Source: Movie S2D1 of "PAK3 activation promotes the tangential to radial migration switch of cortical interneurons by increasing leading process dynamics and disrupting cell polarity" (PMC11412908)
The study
The authors ask how the kinase activity of PAK3, a p21-activated kinase, affects the migration of embryonic mouse cortical interneurons. They express PAK3 mutants in cells from the medial ganglionic eminence (MGE), where many of these interneurons are born, and film them in co-cultures and brain slices.

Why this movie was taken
It is part of the analysis of non-muscle myosin 2B in migrating cells. An MGE explant from a Myosin 2B-GFP mouse embryo was electroporated with mRFP-PAK3-ca (constitutively active kinase, T421E) and cultured on dissociated wild-type cortical cells. GFP reports myosin 2B; mRFP marks cells expressing the mutant. The colour key is not stated: green is presumably GFP, red presumably mRFP, and orange or yellow their overlap. Single panel, spinning-disk microscopy, one frame per minute, 112 frames; the printed clock (hours:minutes) runs from 00:00 to 01:51. No scale bar is given.

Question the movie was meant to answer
How does an interneuron expressing this PAK3 mutant move, and where is myosin 2B in the cell over time?

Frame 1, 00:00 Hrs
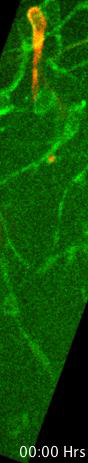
Cortical interneurons born in the MGE migrate in a saltatory way. In other studies, the leading process explores and branches, a swelling carrying the centrosome and Golgi advances into it (PMC4522564), and actomyosin contraction, often behind the nucleus, then helps drive the nucleus forward (PMC7490296). PAK3 acts downstream of Rac and Cdc42 on the actin cytoskeleton and can influence myosin activity, so locking its kinase on may disturb the coordination between process extension and nuclear movement. Myosin 2B-GFP lets us ask where the motor sits as the cell moves.

All explant-derived cells should carry the GFP, whereas the wild-type cortical cells beneath them have none and form an unseen substrate. The GFP-only somata and thin processes, including the one in the close-up, are therefore probably MGE cells that took up no detectable PAK3-ca, and serve as neighbours for comparison.

The one clear mRFP-positive cell is already elongated and polarized. Its rounded soma, with a dimmer interior that is probably the nucleus, tapers into a bright process reaching toward a neighbouring soma, while a second, much fainter branch runs beside it. A compact mRFP spot lies farther ahead, against a GFP-positive process, perhaps the tip of that faint branch. Both signals are strong around the soma and in the base of the process just ahead of it, suggesting myosin 2B there, although the thicker cytoplasm could add to this. Whether the cell is moving or paused cannot yet be told.

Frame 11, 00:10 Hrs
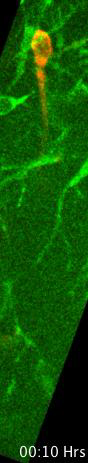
The PAK3-ca cell is migrating: it has switched leading processes and moved its soma forward by about two-thirds of a soma length. Over about seven minutes the brighter branch shortens back to a stub at the soma, while the fainter one thickens, straightens and becomes the sole leading process, reaching a GFP-positive neighbour. The mRFP spot beside that neighbour stays put until 00:05 and then dims, so whether it belongs to this cell is still open. Choosing one branch and withdrawing the other is how interneurons are known to steer, so active PAK3 does not block it here.

The dim nuclear region advances with the soma, fastest in the first minutes, as the tapered cell body rounds up. Myosin 2B-GFP is relatively strong within the retracting branch, consistent with contraction pulling it in. Around the nucleus it is at first strongest ahead, in the tapering soma at 00:01–00:04; the front then weakens, and by 00:09–00:10 GFP forms a thin rim behind the nucleus. The rim appears after the fastest advance, so it cannot explain that movement, and mRFP rises slightly there too.

By the end, a small swelling beyond a narrow neck sits in the process base, possibly the start of the next step.

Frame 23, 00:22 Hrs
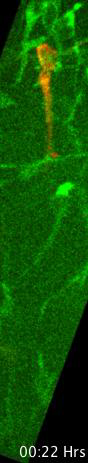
The PAK3-ca cell goes through the preparatory half of a migration step, but hesitantly: the swelling advances, then slides part of the way back before the nucleus follows. In the first four minutes the swelling moves well ahead and draws the neck into a thin strand, while the soma's rear edge advances by about a quarter of a soma length. The rear then stands still until about 00:21, and the swelling returns toward the soma by almost half a soma length. By 00:22 the angular soma bulges slightly into the neck and the gap is nearly closed, mostly because the swelling has come back. The swelling probably carries centrosome and Golgi, though neither is labelled, and its return suggests a link under tension between it and the nucleus. Net soma advance is only about a third of its length, slower than before.

Myosin 2B-GFP keeps a thin rim at the soma's rear until about 00:15 and then fades there, as the rear stops; it remains with mRFP at the soma's front and in the swelling. Loss of the rim as the rear stalls fits a role in moving the rear, but does not prove it.

The leading process keeps its single shaft. The mRFP spot near its tip, beside the GFP-positive process, brightens again from 00:18, perhaps as its growth cone.

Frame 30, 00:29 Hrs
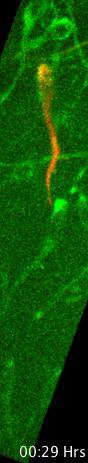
The PAK3-ca cell completes the nuclear step prepared earlier while its leading process turns and lengthens. At the GFP-positive process, its tip first spreads sideways into a fork. By 00:26 a new branch has crossed beyond, and within about three more minutes it reaches the bright neighbour while the side branch withdraws. This again looks like branch selection, and supports reading the earlier spot as a growth cone.

Meanwhile the soma narrows into a short rear tail as the probable nucleus bulges beside it at 00:26–00:27. The tail then retracts, and the soma fills the neck and merges with the swelling. At 00:29 myosin 2B-GFP is relatively rich behind the dimmer, probably nuclear, region: the first hint of a rear cap, consistent with contraction pushing the nucleus, though rounded-up cytoplasm could contribute.

The GFP-only neighbour provides a comparison: its intense myosin 2B patch sits behind its rounded soma, opposite its leading process, and advances late in the interval.

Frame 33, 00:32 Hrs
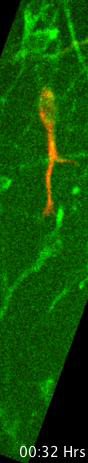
The PAK3-ca cell keeps driving its soma forward, covering most of a soma length in three minutes, fastest in the first. The branch point barely moves, so the cell body is translocating into an anchored leading process. Myosin 2B-GFP remains relatively rich at the rear of the soma, behind the dim, probably nuclear, region through 00:31, then becomes less distinct as the advance slows. This strengthens the case for a rear myosin cap pushing the nucleus, though timing alone does not prove it.

Meanwhile the process branches again where it crosses the GFP-positive process: a triangular bud at 00:30 becomes a thin side branch running close to that process, possibly using it as a guide. The earlier withdrawal was therefore not a final branch choice. The main tip opens from a small knob into a fan by 00:31, supporting its identity as a growth cone.

The GFP-only neighbour's rear patch narrows and elongates, consistent with a contracting trailing end.

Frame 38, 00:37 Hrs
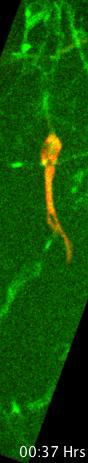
The PAK3-ca cell makes another nuclear step, again soma-first into an anchored process. Its soma advances just over one length in five minutes, with the nucleus moving mostly between 00:33 and 00:35, then slows where its process crosses the GFP-positive process. The side branch there fades to a stub by 00:34 and is then lost, so it proved exploratory.

Myosin 2B-GFP is relatively rich at the rear at 00:33. At 00:34 both signals surround the dark, probably nuclear, region, including strongly ahead of it, but the whole cell brightens and sharpens at that moment and has probably come into focus, so this change need not be redistribution. By 00:35 the rear tapers into a GFP-rich tail that retracts as the soma rounds. This fits rear contraction, with possible pulling from the front, but a GFP-only process touching the tail may add signal.

As the soma slows, the growth cone splits at 00:35. One branch passes the GFP-only neighbour's tail and elongates quickly, while the other stays short, so nuclear movement and process extension still alternate partly. The neighbour also advances, its myosin-rich tail retracting late, after 00:35.

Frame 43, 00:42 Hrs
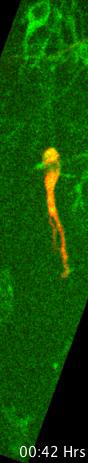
The PAK3-ca cell slows but stays in mid-step: its rear advances by under half a soma length, almost all between 00:38 and 00:41, then pauses. The dim region, probably the nucleus, shifts to the front of the soma and by 00:41 forms a band where the GFP-positive process crosses, with rounded cytoplasm behind it and a broadening process base ahead. The nucleus may be held up at this crossing, although the crossing process or a change in focus could also produce the band.

Myosin 2B-GFP is relatively rich in the rear cap through 00:42. The GFP-only process that touched the tail is gone by 00:41, so overlap with it no longer explains the cap. The soma pauses with the cap in place, which hints that rear myosin alone does not set when the rear moves, but a pause of one minute is little evidence.

The leading process keeps exploring: the short branch lengthens quickly by 00:39 and then thins, lying close alongside the main shaft, while the main growth cone inches forward, spreads, and becomes compact at 00:42. The GFP-only neighbour meanwhile pulls its tail away.

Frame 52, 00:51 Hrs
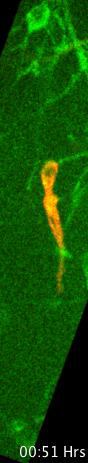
The PAK3-ca cell finishes its slow step and sets up the next: its rear catches up with a nearly stationary, probably nuclear, dim region, then a swelling separates ahead. The rear advances about half a soma length, mostly by 00:45, and stalls. The band seen at 00:42 becomes a rounded dim region in place, strengthening its nuclear identity and suggesting that the cytoplasm behind it flowed forward.

The myosin 2B-rich rear cap accompanies this advance, thinning as it goes, and is lost by 00:48. From 00:47 GFP is strongest well in front of the nucleus, toward the forming neck and in the swelling. By 00:50 the narrow neck leads into a broad, bright swelling, probably carrying the centrosome and Golgi. Myosin probably redistributes as the step ends, though thicker cytoplasm may contribute.

The short branch lies against the main shaft and appears to merge, leaving a slit. The growth cone holds until 00:47, hooks sideways at 00:48, then extends thinly past a GFP-only process by 00:50, while the soma is paused.

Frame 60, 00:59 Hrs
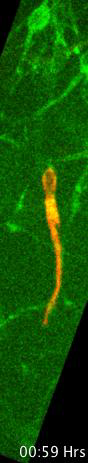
The PAK3-ca cell extends its leading process while the soma is parked, then begins the next nuclear step. Until 00:56 the rear barely moves and the neck narrows. Meanwhile the growth cone meets a GFP-only process, turns along it by 00:54, then crosses and advances about one soma length in all, as the distal shaft thickens. Extension continues as the nuclear phase begins, so the two overlap rather than strictly alternate.

By 00:58 the dim, probably nuclear, region has elongated and filled the neck, and by 00:59 it abuts the swelling. The rear has followed only slightly, so the nucleus is apparently being squeezed forward before the whole soma translocates.

Myosin 2B-GFP is brightest in the swelling ahead of the nucleus, with no clear rear cap, but it has been so all through the pause and rises little as the nucleus starts to move. The nucleus therefore enters the neck without a visible rear cap, which allows pulling from the front, yet myosin's front position does not by itself time the step, and thick cytoplasm still confounds the signal. The slit closes by 00:59, leaving a small spur, which suggests that the two strands merge or one retracts.

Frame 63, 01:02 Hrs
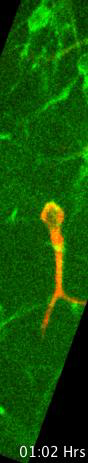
The PAK3-ca cell completes its nuclear step in a burst. Between 00:59 and 01:00 the squeezed, dim and probably nuclear region jumps forward by most of a soma length and rounds up against the former swelling. It then only creeps on, while the trailing cytoplasm forms a short tail that shortens at 01:01 and is gone by 01:02.

Myosin 2B-GFP, which was ahead of the nucleus just before the jump, is relatively rich in the tail at 01:00 and in a rear cap at 01:02. This fits front pulling first, then rear contraction that clears the tail and perhaps adds a late push, although a one-minute interval could hide an earlier rear build-up. By 01:02 a small swelling forms ahead; the GFP-rich spot beside it may belong to a GFP-only process that has just crossed the shaft.

As the nucleus jumps, the leading process sprouts a side branch near its GFP-only contact. The branch lengthens quickly by 01:01 while the main tip inches forward, so branching and nuclear movement again overlap.

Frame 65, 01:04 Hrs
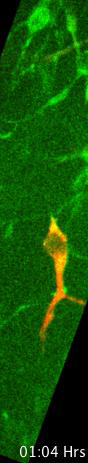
The PAK3-ca cell starts another nuclear step almost at once, without the long pause that preceded the last one. By 01:03 the dim, probably nuclear, region has elongated into the neck while the rear edge barely moves; by 01:04 it has jumped forward by most of a soma length, absorbing the swelling into a broad process base. The branch point stays put, so the process again serves as an anchor.

Myosin 2B-GFP becomes relatively rich in a thicker rear cap at 01:03, before the jump, then fills the tapering tail at 01:04. The front is relatively mRFP-rich at 01:03, unlike the previous step. This order favours rear contraction pushing the nucleus here, although cytoplasm left behind would also thicken the cap.

The GFP-rich spot beside the swelling resolves into a crossing GFP-only process, so it was probably not this cell's myosin.

Both branches persist, and the main tip extends slightly during the jump.

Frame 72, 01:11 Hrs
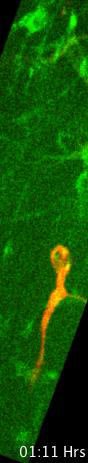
The PAK3-ca cell tidies up its rear and parks its soma, while its leading process extends and one branch becomes dominant. The tail thins to a short strand that is relatively rich in myosin 2B-GFP at 01:05–01:06 and is gone by 01:07, consistent with contraction retracting it. The probable nucleus stays nearly still until 01:10, so a myosin-rich tail can act on the rear without moving the nucleus much further.

GFP edges the rounded rear at 01:07–01:08, then weakens there and becomes relatively strong ahead of the nucleus by 01:10. The rear then advances slightly by 01:11, as the soma becomes small and ring-like; cytoplasm may have flowed forward, though a focus change could contribute.

Meanwhile the main branch lengthens by about one soma length, and from 01:08 its base thickens beyond the branch point. The side branch thins but persists at the edge of view, so cytoplasm is probably being committed to the main branch before the nucleus reaches the fork.

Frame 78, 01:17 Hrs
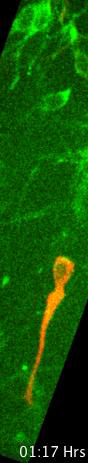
The PAK3-ca cell commits to one leading branch while its soma stays parked, then starts a new step. The side branch fades by 01:12 and loses detectable mRFP by 01:13, leaving an angular stub at the fork. Its cytoplasm is probably withdrawn into the swelling, which now sits at the fork and in the main shaft beyond. The main tip only creeps forward and becomes compact.

The rear edge hardly moves until 01:16, while the neck narrows. Between 01:16 and 01:17 the soma and the dim, probably nuclear, region advance together by nearly half a soma length, shortening the neck while the fork holds.

A thick rear cap rich in both signals at 01:12 thins and fades by 01:15–01:16 without moving the soma; a GFP-only process lies against the rear then and may add to its GFP. GFP in the swelling stays high throughout the pause and shows briefly in the neck at 01:16, just before the advance, then edges the blunt rear at 01:17. The order is compatible with front pulling followed by rear contraction, but the steady swelling signal gives no clear trigger. The thick cap also weakens the idea that rear cytoplasm had already flowed forward at 01:11; focus change is likelier.

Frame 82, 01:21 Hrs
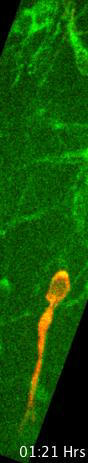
The PAK3-ca cell carries out the step begun at 01:17 gradually rather than as a jump, and resets for the next one as the nucleus reaches the fork. The dim, probably nuclear, region elongates into the neck by 01:19 and advances about half a soma length overall. The rear hardly moves at first, then catches up, mostly between 01:20 and 01:21, as the cell body rounds. The angular stub holds its place and ends up at the soma's front, so the fork still acts as an anchor. Beyond it, the swelling moves down the chosen shaft, leaving a new narrow neck by 01:21.

The rear is relatively mRFP-rich at 01:18; myosin 2B-GFP then builds into a distinct cap by 01:20, just before the rear's fastest advance, and persists at 01:21. This supports rear contraction late in the step, after the nucleus has entered the neck, though cytoplasm gathered behind it may contribute.

Meanwhile the leading tip extends by nearly a soma length and splits into two thin branches by 01:21, so exploration continues during nuclear movement.

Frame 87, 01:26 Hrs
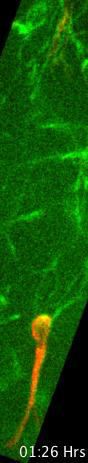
The PAK3-ca cell makes a full nuclear step past the fork, with its rear advancing about one and a half soma lengths. The rear is still at first while the neck narrows, then accelerates. The dim, probably nuclear, region bulges into the neck at 01:23, elongates against the swelling at 01:24 and moves into it by 01:25, before the soma rounds up.

The earlier myosin 2B-rich rear cap fades through 01:22–01:24, leaving the rear mRFP-rich, while GFP is relatively strong in the neck and swelling at 01:22–01:23. A GFP-only process touches the swelling at 01:23, however, and may supply part of that signal. At 01:25 GFP fills a pointed tail and at 01:26 a rounded cap. The nucleus thus enters the neck while rear myosin is low and the rear then contracts, which allows early front pulling; but the cell is passing through the same crossing process, now beside its rear, so overlap and gathered cytoplasm may add to the tail as well.

Meanwhile one terminal branch lengthens and thickens by about half a soma length while its thin sister persists, so branch selection overlaps nuclear movement. Far behind, thin mRFP-positive processes become clearer, possibly from a second PAK3-ca cell.

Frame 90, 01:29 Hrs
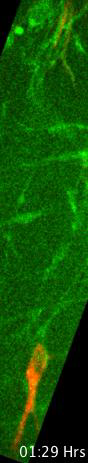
The PAK3-ca cell launches another nuclear step without pausing, and this time the rear drives forward with the nucleus from the start. The rear edge advances about one soma length between 01:26 and 01:28, then stops. The dim, probably nuclear, region makes most of its move in the first minute and ends up against the bright process base.

Myosin 2B-GFP, already capping the rear at 01:26, concentrates into a compact, pointed cap at 01:27, thins to a rim by 01:28 and is lost by 01:29 as the rear stalls. GFP then lies mainly along one flank of the soma. This timing favours rear contraction pushing the nucleus, unlike the previous step's front-first order, although a GFP-only process near the rear may add signal, especially at 01:28.

By 01:29 an mRFP-rich swelling bulges ahead of the nucleus, probably preparing the next step. The shaft shortens toward the fork, whose two branches persist. Far behind, the mRFP-positive process extends a thin tip, consistent with a second exploring PAK3-ca cell.

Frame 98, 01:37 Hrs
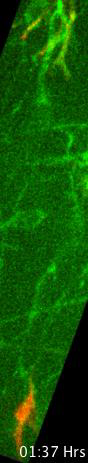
The PAK3-ca cell completes the step it was preparing at 01:29, bringing its body to the fork. Its rear holds until 01:31, then advances steadily, by about a quarter of a soma length each minute, through 01:35, while the swelling spreads down the shaft and loses its bulge. The dim, probably nuclear, region first rounds up, then at 01:34 bulges along one flank of the bright process base, as if squeezed past it. By 01:36 the cell body has collapsed into a wedge at the fork, trailing a thin strand that persists at 01:37; the nucleus can no longer be traced clearly.

The rear cap is mRFP-rich at 01:32–01:33, then compact and relatively rich in myosin 2B-GFP at 01:34. No GFP-only process overlies it then, so this is probably the cell's own myosin. The rear was already advancing at the same pace before the cap became GFP-rich, so the cap fits rear contraction late in the step rather than a trigger for it. The GFP-tinged strand may be its remnant.

One fork branch remains the main process, while the other is reduced to a spur. Near the explant, mRFP-positive processes extend, one forking at 01:32, then draw back, while another appears from 01:34; these are probably other exploring PAK3-ca cells.

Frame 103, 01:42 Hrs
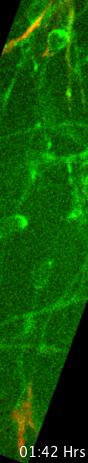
The PAK3-ca cell stops advancing after reaching the fork and goes back to exploring. Its wedge-shaped body holds position while the reduced spur becomes a second forward branch by 01:39–01:40, is hard to see at 01:41 and is clear again at 01:42, so the earlier branch choice was not final. The trailing strand persists, unlike earlier tails that retracted within minutes; its visible end even reaches slightly farther back by 01:40, like a thin trailing process, and shortens again by 01:42. It shows no sustained myosin 2B-rich cap, which fits weak rear contraction. GFP beside it seems to belong to an adjacent process. The mRFP fades as the body thins, either because cytoplasm has flowed into the branches or because the cell is leaving focus; the nucleus remains untraceable.

GFP-only cells offer a clearer comparison. Near the explant, one gathers myosin 2B into a rear arch by 01:38 and a dense point by 01:40–01:41; its rear then moves forward and rounds up at 01:42, consistent with rear contraction.

Nearby, one mRFP-positive process elongates to the edge of view, while another advances its growth cone, which splits at 01:40.

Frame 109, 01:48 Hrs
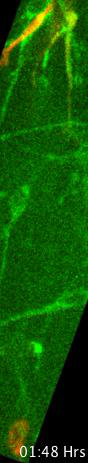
The PAK3-ca cell closes its trailing end, rounds up again and moves on slowly, by about half a soma length. The rear strand shortens from 01:43 and is gone by 01:45. Over the same minutes the second forward branch is lost, so its regrowth was again exploratory, and the wedge becomes an oval around a dim centre. This is probably the nucleus, traceable again. The rear shows no sustained myosin 2B-rich cap, so strand withdrawal apparently needed little local build-up, although the weak signal could hide one.

Neighbouring GFP-only cells keep stepping. One condenses a faint rear spot into a cap at 01:43, which advances quickly through 01:45, thins, then re-forms as a bright patch at 01:48. Near the explant, another's rear arch collapses into a compact patch at 01:44 and narrows into a tail behind a faint rounded soma. Both fit rear contraction.

Beside it, an mRFP-positive process reaches a crossing GFP-positive process, where its tip widens at 01:46–01:47, while a rounded swelling, possibly its soma, emerges at its base.

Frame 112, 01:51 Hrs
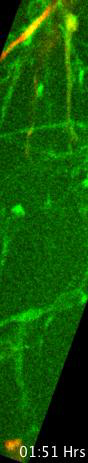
The PAK3-ca cell resumes contracting its rear as the movie ends. Its rear edge moves forward by 01:49, holds, then collapses around the dim, probably nuclear, region, so the ring seen until 01:50 becomes a compact spot rich in both signals at 01:51. This could be a rear cap left as the nucleus moves beyond view, but the cell is at the field edge and may also be leaving focus.

A GFP-only cell gives a clearer parallel: its myosin 2B spreads over the rear of a rounded soma at 01:50, then condenses into a bright cap that jumps forward by 01:51. Another cell's cap breaks up instead, so caps are transient.

Near the explant, one mRFP-positive growth cone reaches the GFP-positive process by 01:49 and crosses it by 01:51, while its neighbour's tip extends beyond the crossing and forks. The swelling at that neighbour's base stays rounded, supporting its identity as a soma. Cells with active PAK3 therefore still extend and fork their processes, although these frames cannot say whether they do so at the normal rate.

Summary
Migrating MGE interneurons alternate leading-process exploration with bursts of nuclear movement, which actomyosin contraction helps to drive. The PAK3-ca cell kept this saltatory cycle going while crossing nearly the whole field, about 13 soma lengths, in 01:51. It chose one leading branch by 00:10, then sent a swelling ahead that slid partly back before the nucleus followed by 00:29. Further steps came at 00:29–00:32 and 00:33–00:35. The soma slowed at a process crossing around 00:37–00:42 and parked until about 00:56. The dim, probably nuclear, region then squeezed into the neck and jumped at 00:59–01:00 and again at 01:03–01:04. After another pause to 01:16, steps followed at 01:17–01:21, 01:21–01:26 and 01:26–01:28, then a steady advance to the fork at 01:31–01:36. After a halt to about 01:42 the cell rounded up and moved on slowly to the field edge. The process anchored most steps at its branch points while its tip kept extending, forking and withdrawing branches. Myosin 2B-GFP shifted repeatedly between neck, swelling and rear.

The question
The movie answers partly. This cell moves by saltatory, largely directional steps with branch selection, and exploration often overlaps nuclear movement. Myosin 2B-GFP is dynamic: it is strongest in the swelling ahead of the nucleus throughout the long pause (00:47–00:59), and in a transient rear cap or tail during and after many advances (00:30–00:31, 01:00–01:06, 01:20–01:21, 01:25–01:27, 01:34). The 01:04 and 01:26 frames show the tail and cap well. Companion movies show the same elements: the control cell carries myosin in the process base and a bright rear cap or tail during its steps, and a kinase-dead PAK3 cell also forms rear caps as its soma moves. Neither place is therefore peculiar to active PAK3. With one followed cell per condition and no scale bars, the movies cannot show what kinase activity changes in speed or in myosin level. Cytoplasmic thickness, mRFP that is clipped at its brightest, focus changes and GFP-only processes limit localization, and contraction is inferred.

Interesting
First, the order of myosin enrichment varies between steps: the nucleus entered the neck with no rear cap at 00:58–00:59 and with a fading one at 01:22–01:24, the rear brightening afterwards, but a rear cap preceded the jump at 01:03–01:04. Interneurons may switch between pulling and pushing the nucleus; pulling could also come from dynein on microtubules, which is not labelled here (PMC7490296). A GFP-only process crossing the swelling weakens the 01:23 case. Confidence is low; GFP normalized to a cytosolic marker, with a nuclear label and local myosin inhibition, would test it.

Second, myosin at either end does not guarantee movement: the swelling stayed GFP-rich through some ten minutes of pause before 00:58, and the soma stayed parked with a rear cap at 01:12–01:14, though a GFP-only process lay against it. The halt with a cap at 00:41–00:43 was only a minute or two. Nuclear squeezing or substrate adhesion may be limiting. Confidence is moderate for the mismatch, low for the cause; traction-force imaging or microchannels of graded width could separate them.

Third, branches often arise at or near crossings with GFP-positive processes (00:24–00:26, 00:30, 01:00), and the soma slowed at one crossing (00:37–00:42). Neighbours may guide or hinder migration, but focal depth is unknown and chance overlap is possible, so confidence is low. Three-dimensional imaging at varied cell density, with adhesion blocked, would test it.

